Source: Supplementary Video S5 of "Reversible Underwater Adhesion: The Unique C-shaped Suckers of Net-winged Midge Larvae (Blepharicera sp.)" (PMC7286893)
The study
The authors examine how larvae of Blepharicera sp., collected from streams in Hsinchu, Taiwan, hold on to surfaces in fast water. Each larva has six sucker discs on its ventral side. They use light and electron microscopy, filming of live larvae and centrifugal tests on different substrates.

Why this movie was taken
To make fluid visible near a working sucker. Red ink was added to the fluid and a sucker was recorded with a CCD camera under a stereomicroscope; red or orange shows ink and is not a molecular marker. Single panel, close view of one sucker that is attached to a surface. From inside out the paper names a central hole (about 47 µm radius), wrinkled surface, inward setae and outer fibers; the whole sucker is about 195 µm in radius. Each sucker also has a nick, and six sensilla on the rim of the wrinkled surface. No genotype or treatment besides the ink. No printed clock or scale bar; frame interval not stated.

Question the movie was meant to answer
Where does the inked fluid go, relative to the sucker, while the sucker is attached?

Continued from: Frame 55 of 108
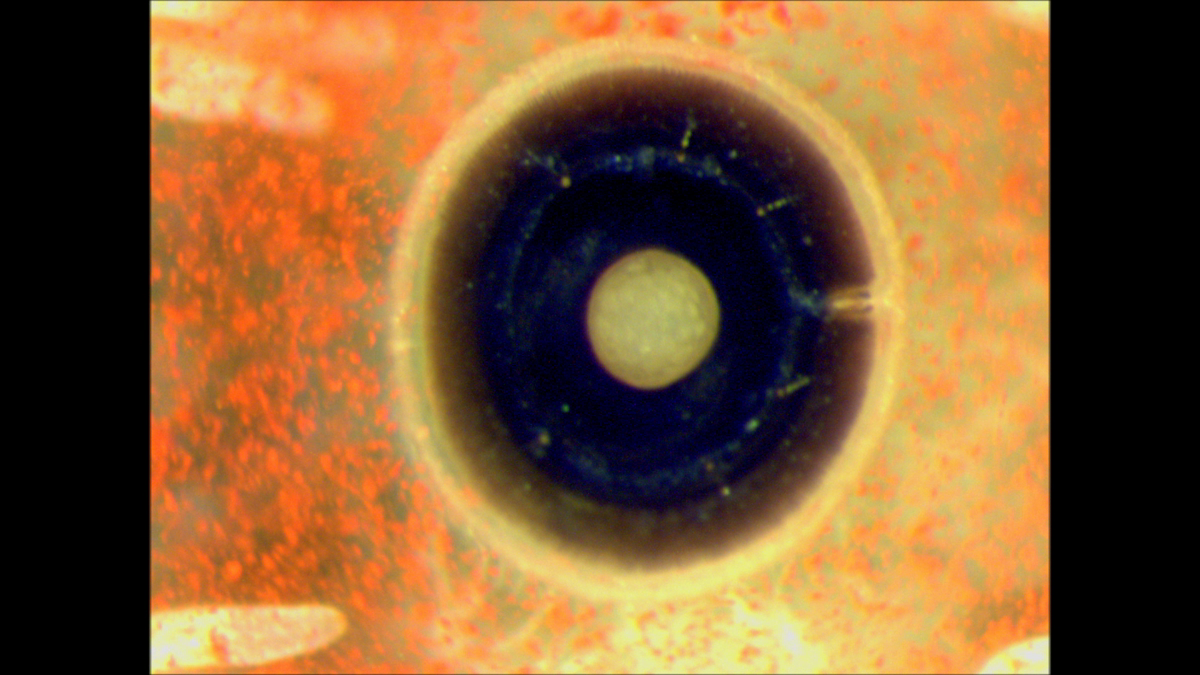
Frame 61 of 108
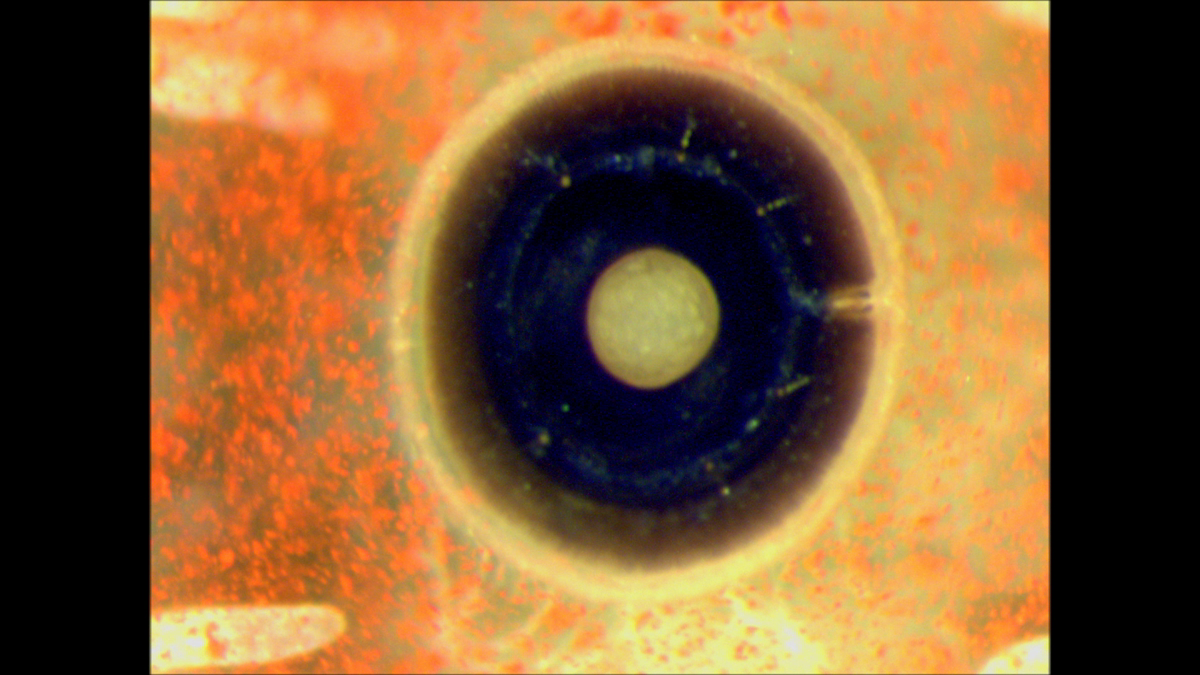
The sucker stays sealed, and the inked water outside keeps passing along its margin with a slight outward slant on the flank opposite the nick, the opposite of what suction through a leak should produce. A small bright speck far out among the ink travels about 16 µm mainly parallel to the adjacent rim and ends slightly farther from the disc. A rounded clump farther along the same flank takes a similar course but covers only about two-thirds of the distance, although it lies no closer to the fringe.

Two influences therefore seem to set the speed. On average the water moves about 3 µm per new image beside the fringe and about 6 µm well away from it, on both flanks, which fits drag from the disc. Individual particles depart from that average, probably because they float at different heights above a nearby surface.

The sensilla, narrow nick and hole outline remain fixed, with no ink visible in the nick or hole. The larva shows no stroke that could be driving this drift, so bath flow remains the likelier cause.

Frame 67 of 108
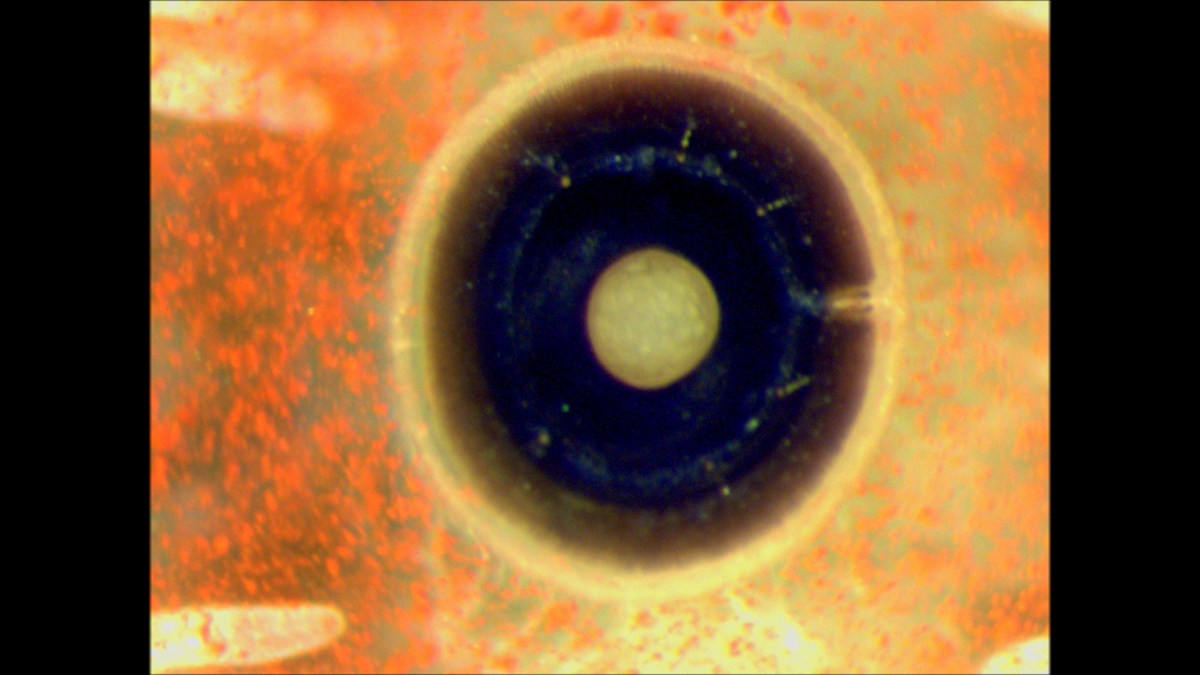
The sucker keeps its seal while the ink goes on sliding past its margin rather than under it. Opposite the nick, a compact clump near the fringe moves parallel to the rim with almost no change in its gap. A larger rounded clump farther along the same flank goes somewhat farther, with a slight outward slant. A small bright speck lying farther out than the first clump brightens but moves only about half as far as that clump. This supports the idea that particles drift at different heights above a slowing surface, because distance from the disc predicts the opposite order here. The speck's brightening probably reflects a change of tilt or depth.

The fringe, nick, sensilla and hole outline stay fixed, with no ink visible in the nick or hole. Continued drift in one direction without a sucker stroke again points to bath flow, although seepage hidden by the dark cuticle remains possible.

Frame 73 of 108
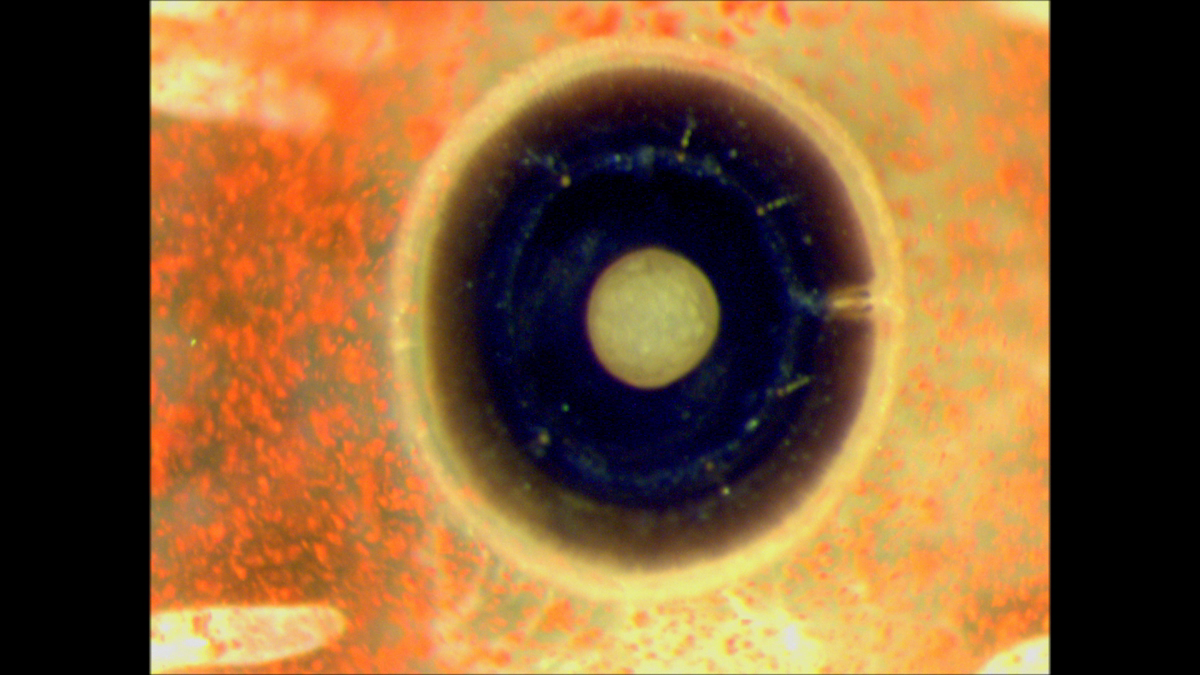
The sucker goes on holding, and the inked water still slides along its margin instead of going under it. Opposite the nick, a bright speck well out from the disc can be followed as it brightens, moving mainly parallel to the rim and ending slightly farther from the sucker. A compact clump near the fringe advances in the same direction without closing its gap.

The bright speck I followed earlier, lying between these two, brightens but stays almost in place, then is no longer visible at the end. A nearly stationary particle beside drifting ink fits my suggestion that height above a slowing surface sets the speed: this one was probably close to or touching that surface, and a change of tilt or depth could then hide it. Suction strong enough to move the water there should have bent the neighbouring paths inward.

The nick, sensilla and hole outline remain fixed, with no visible ink in the nick or hole, so the larva still shows no pumping stroke or release.

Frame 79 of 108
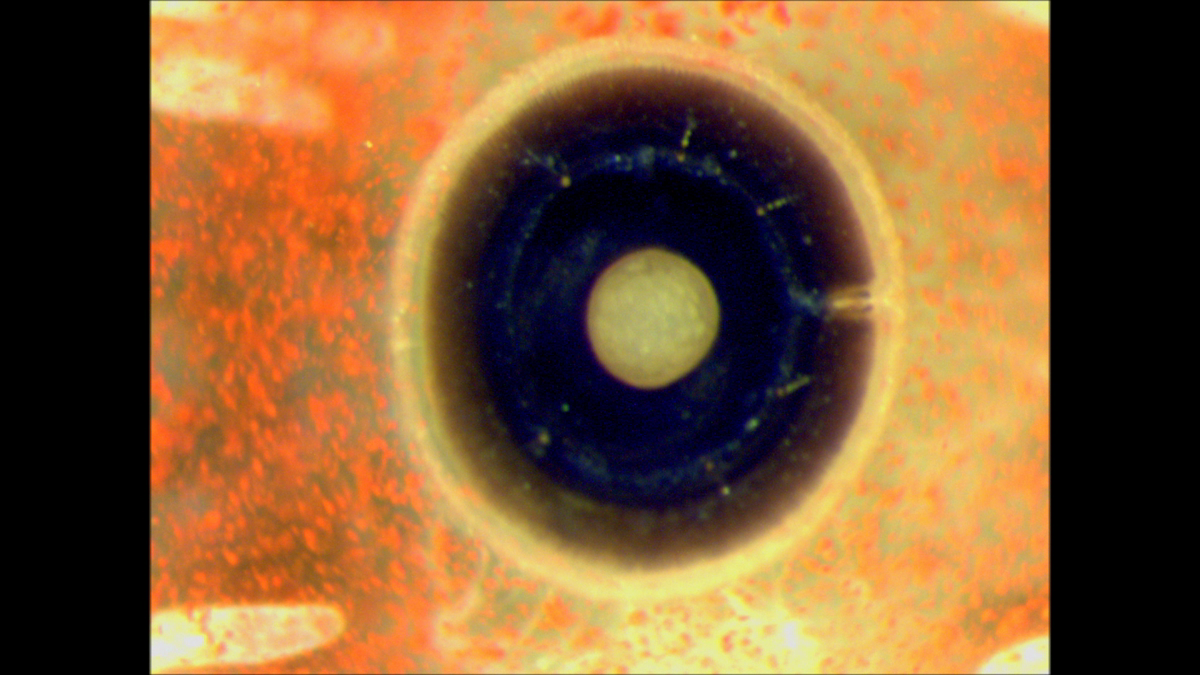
The sucker goes on holding, and the inked water still moves along its margin with a slight outward slant rather than under it. Opposite the nick, a loose cluster of ink partway out from the fringe keeps roughly the same arrangement as it drifts parallel to the rim. An elongated clump farther along that flank moves the same way, ending slightly farther from the disc. Ink travelling together like this is what a shared bath current would produce; a leak should make the nearest clumps converge on the margin.

The bright speck I was following far out from the disc disappears partway through, and another appears near the fringe at the end. The gap is too large to link them, so this is not evidence of inward transport.

The rim, nick, sensilla and hole outline stay fixed, with no ink visible in the nick or hole. The larva probably maintains the low pressure without renewed pumping, although slow seepage under the dark cuticle could still escape notice.

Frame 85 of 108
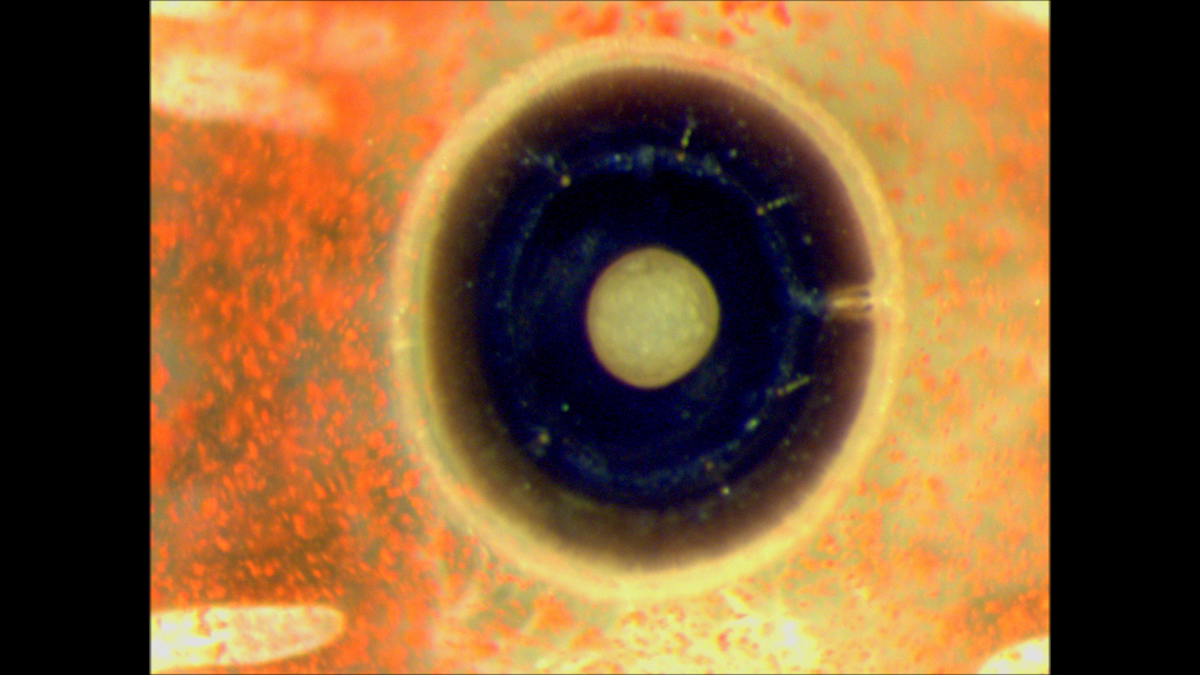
The sucker keeps its grip and seal, and the inked water still drifts past the margin rather than under it. Opposite the nick, the elongated clump farther along the flank keeps moving roughly parallel to the nearby rim, with a slight outward slant. The loose cluster partway out follows a similar course over little more than half that distance. Unequal speeds in a shared direction again fit a sheared bath current, with particles probably at different heights above the gripped surface.

The bright speck that had appeared near the fringe stays almost in place, then is lost from view without crossing the margin, so it was not being sucked in. Finer ink near the fringe becomes more streaked and oblique, but streak orientation alone cannot tell inflow from outflow. Another speck appears well outside the nick, with no earlier position to link it to.

The nick, sensilla and hole outline stay fixed, and no ink shows in the nick or hole, so the larva still makes no visible pumping stroke.

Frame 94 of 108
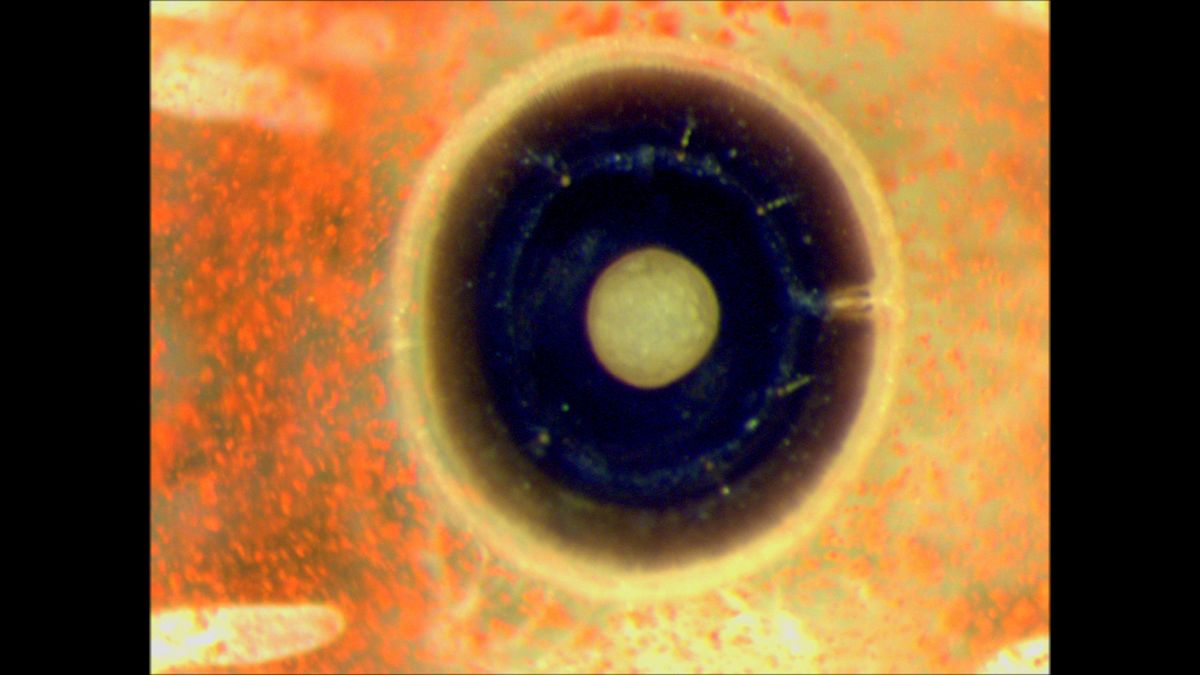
The sucker keeps its hold, and water right beside its margin barely moves while ink farther out goes on streaming past. Opposite the nick, a short clump lying close to the fringe creeps only about 4 µm along the rim over the whole interval and neither enters the margin nor closes its gap. This is where a leak under suction should pull hardest, so its lack of inward movement supports a seal with little or no inflow on this flank. Farther out the drift quickens, to about 3 µm per new image some 35 µm from the rim and about 5 µm at 100 µm, still mainly parallel to the rim with a slight outward slant.

On the nick side, the clump that passed the nick's mouth earlier has rounded toward the downstream side of the disc. It moves about 10 µm along the curved margin and still keeps a gap of about 14 µm. The speck outside the nick is lost without being seen to enter it.

The nick stays narrow, the sensilla and hole outline stay fixed, and no ink shows in the hole. Its speckled floor creeps by less than a micrometre relative to the rim, so there is still no visible stroke or release.

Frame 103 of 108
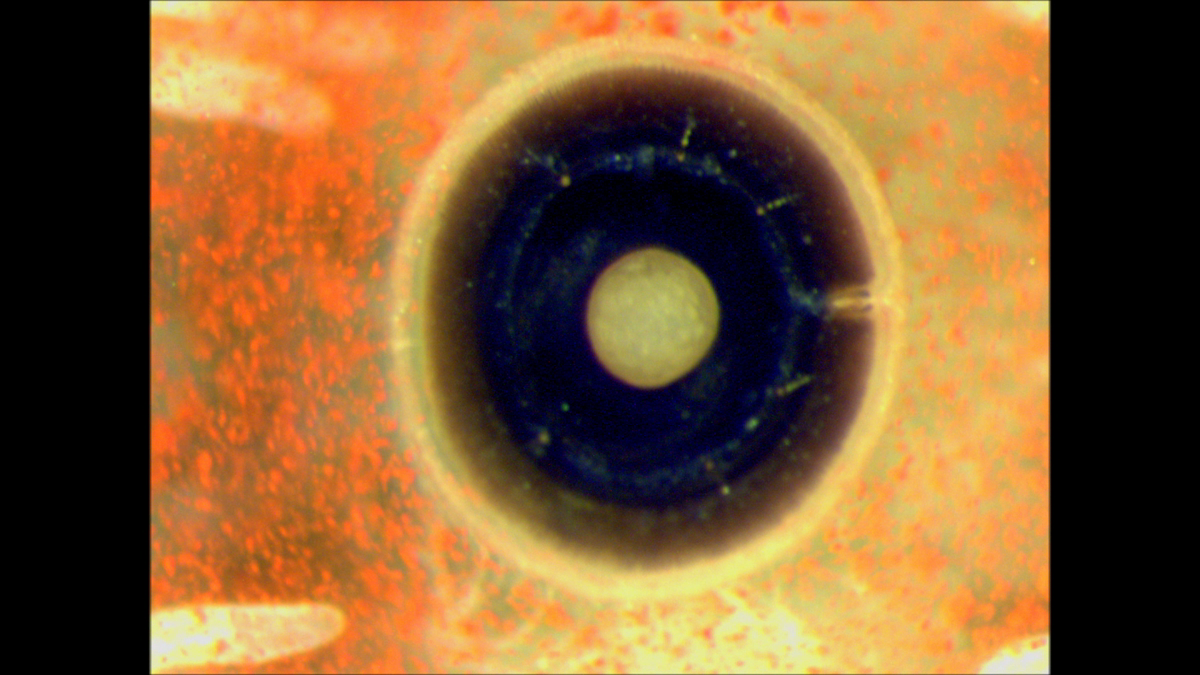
The sucker keeps its seal, and the drift along its margin can be followed again. Opposite the nick, a clump beside the fringe creeps parallel to the rim at an unchanged gap, while a bright speck much farther out moves about as far with a slight outward slant. A loose ring-shaped clump between them appears to go about twice as far. Distance from the disc again fails to predict speed, which fits ink at different heights above the gripped surface in one bath current. If the creeping clump is the one that seemed nearly still before, it is not firmly stuck, making its failure to move inward a better test of the seal.

A pale glint now lies over the fringe. With no earlier position to trace, it is probably a particle above the cuticle and not evidence of a crossing.

The nick stays narrow, the sensilla and hole outline stay fixed, and no ink enters either opening. The larva therefore holds on without a visible stroke, though hidden seepage cannot be ruled out.

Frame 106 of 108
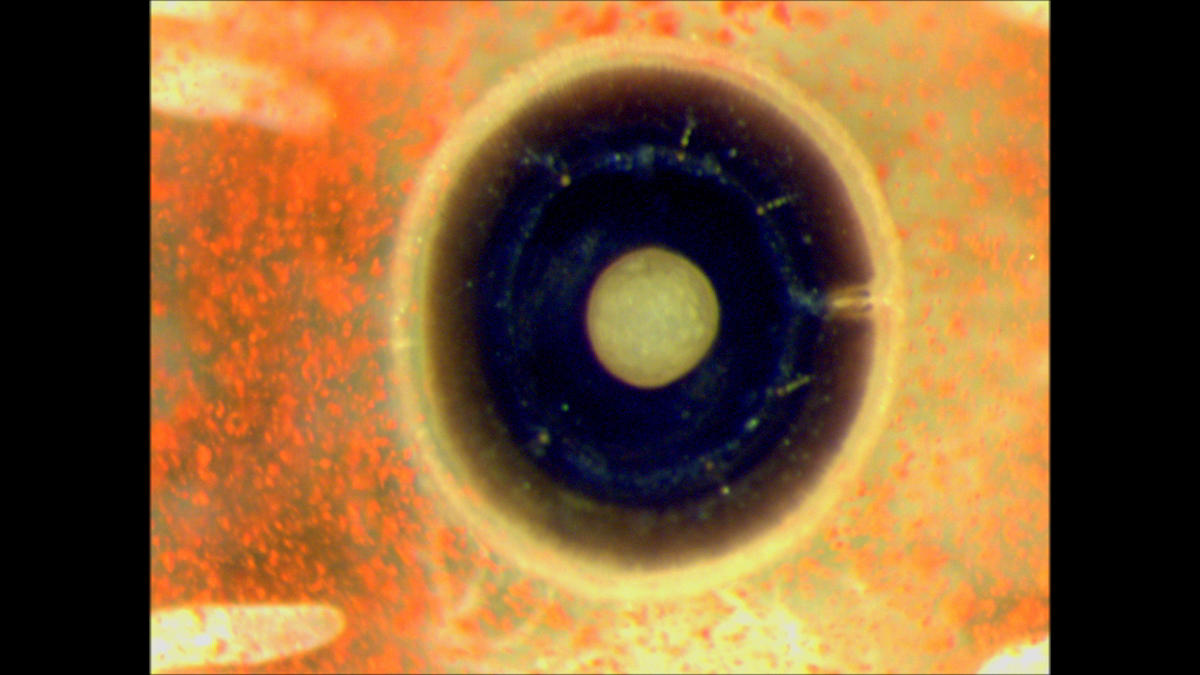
The sucker ends this stretch as it began, attached and sealed, while the bath carries ink past it. Opposite the nick, the ring-shaped clump advances parallel to the rim with a slight outward slant. A rounded clump below it goes somewhat farther, and a small clump beside the fringe moves less and keeps its gap. Suction through a leak should have drawn that nearest clump inward.

The pale glints over the fringe stay fixed while the ink drifts, so my reading of one as a particle floating above the cuticle now looks less likely; it is probably part of the fringe or stuck to it. The bright speck far out is lost from view without a path toward the disc.

The nick stays narrow, the sensilla do not shift and the hole stays free of ink. So far, then, the visible fluid goes around the attached sucker, consistent with low pressure held without a visible stroke, though slow seepage under the dark cuticle remains untested.

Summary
The larva holds on with a cuticular disc. In blepharicerids generally, muscles raise a piston above the central hole, lowering the pressure in the sealed cavity so that outside water presses the disc down. In a related genus the outer fringe lies outside the seal, which forms at the disc's rim, and the notch opens just before release (PMC8565926).

The sucker appeared attached at frame 1 and still at frame 106, with no release, reattachment or pumping stroke. The nick kept its width, the hole kept its area, and the sensilla and rim moved together by only about 2 µm, possibly image drift. The speckled floor of the hole did move relative to the rim: it crept about 2–3 µm up to frame 31, twitched about 1.5 µm between frames 40 and 43, and then crept about 3 µm by frame 106.

The surrounding fluid moved throughout, in one direction on both flanks. It parted around the disc at right angles to the nick's axis. Near the fringe it covered about 2–3 µm per new image, and about 5–7 µm farther out. It slowed by roughly a fifth to a third over the movie at most places measured. Each image is shown for three frames, so apparent pauses are not real. No clock is shown, so times are frame numbers.

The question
The visible inked fluid stays outside the attached sucker and flows around it, with no seen entry through the fringe, nick or hole. The best evidence is two clumps. One passed the nick's mouth about 13 µm outside the fringe (frames 22–31) and followed the margin to frame 94 without turning in. One opposite the nick kept a gap of about 15 µm while sliding some 50 µm along the rim (frames 13–64). In the paper's companion movie (Supplementary information 5) the nick gapes, the hole is tinted with ink, and ink specks travel from the nick toward the hole. Entry was therefore visible in this kind of preparation when the nick was open.

The answer is partial. Dark cuticle could hide a thin film, the fringe might exclude ink clumps while admitting clear water, and clear fluid leaving the sucker would be hard to see.

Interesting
1. The floor seen through the hole moves a few micrometres while the rim stays put. It may be the piston or tissue behind it, adjusted by muscle while suction is held. I am fairly sure of the relative movement but not of the tissue or cause, and movement toward or away from the surface was not measurable. Muscle recordings or an anaesthetic, combined with cavity pressure measurements, could test this.

2. The contrast with the companion movie suggests that the nick acts as a gate: closed, ink passes by; open, ink enters. Confidence is moderate, because these are two separate recordings. Filming one sucker through opening and closing of its nick, with beads in the water, would test it.

3. Pale, finger-like structures flank the sucker while ink moves around them. They are probably gill filaments; if so, attachment may keep them in moving water. I have moderate confidence in the identity and little in the benefit. Anatomical tracing and oxygen-sensitive dyes in flow would test both.

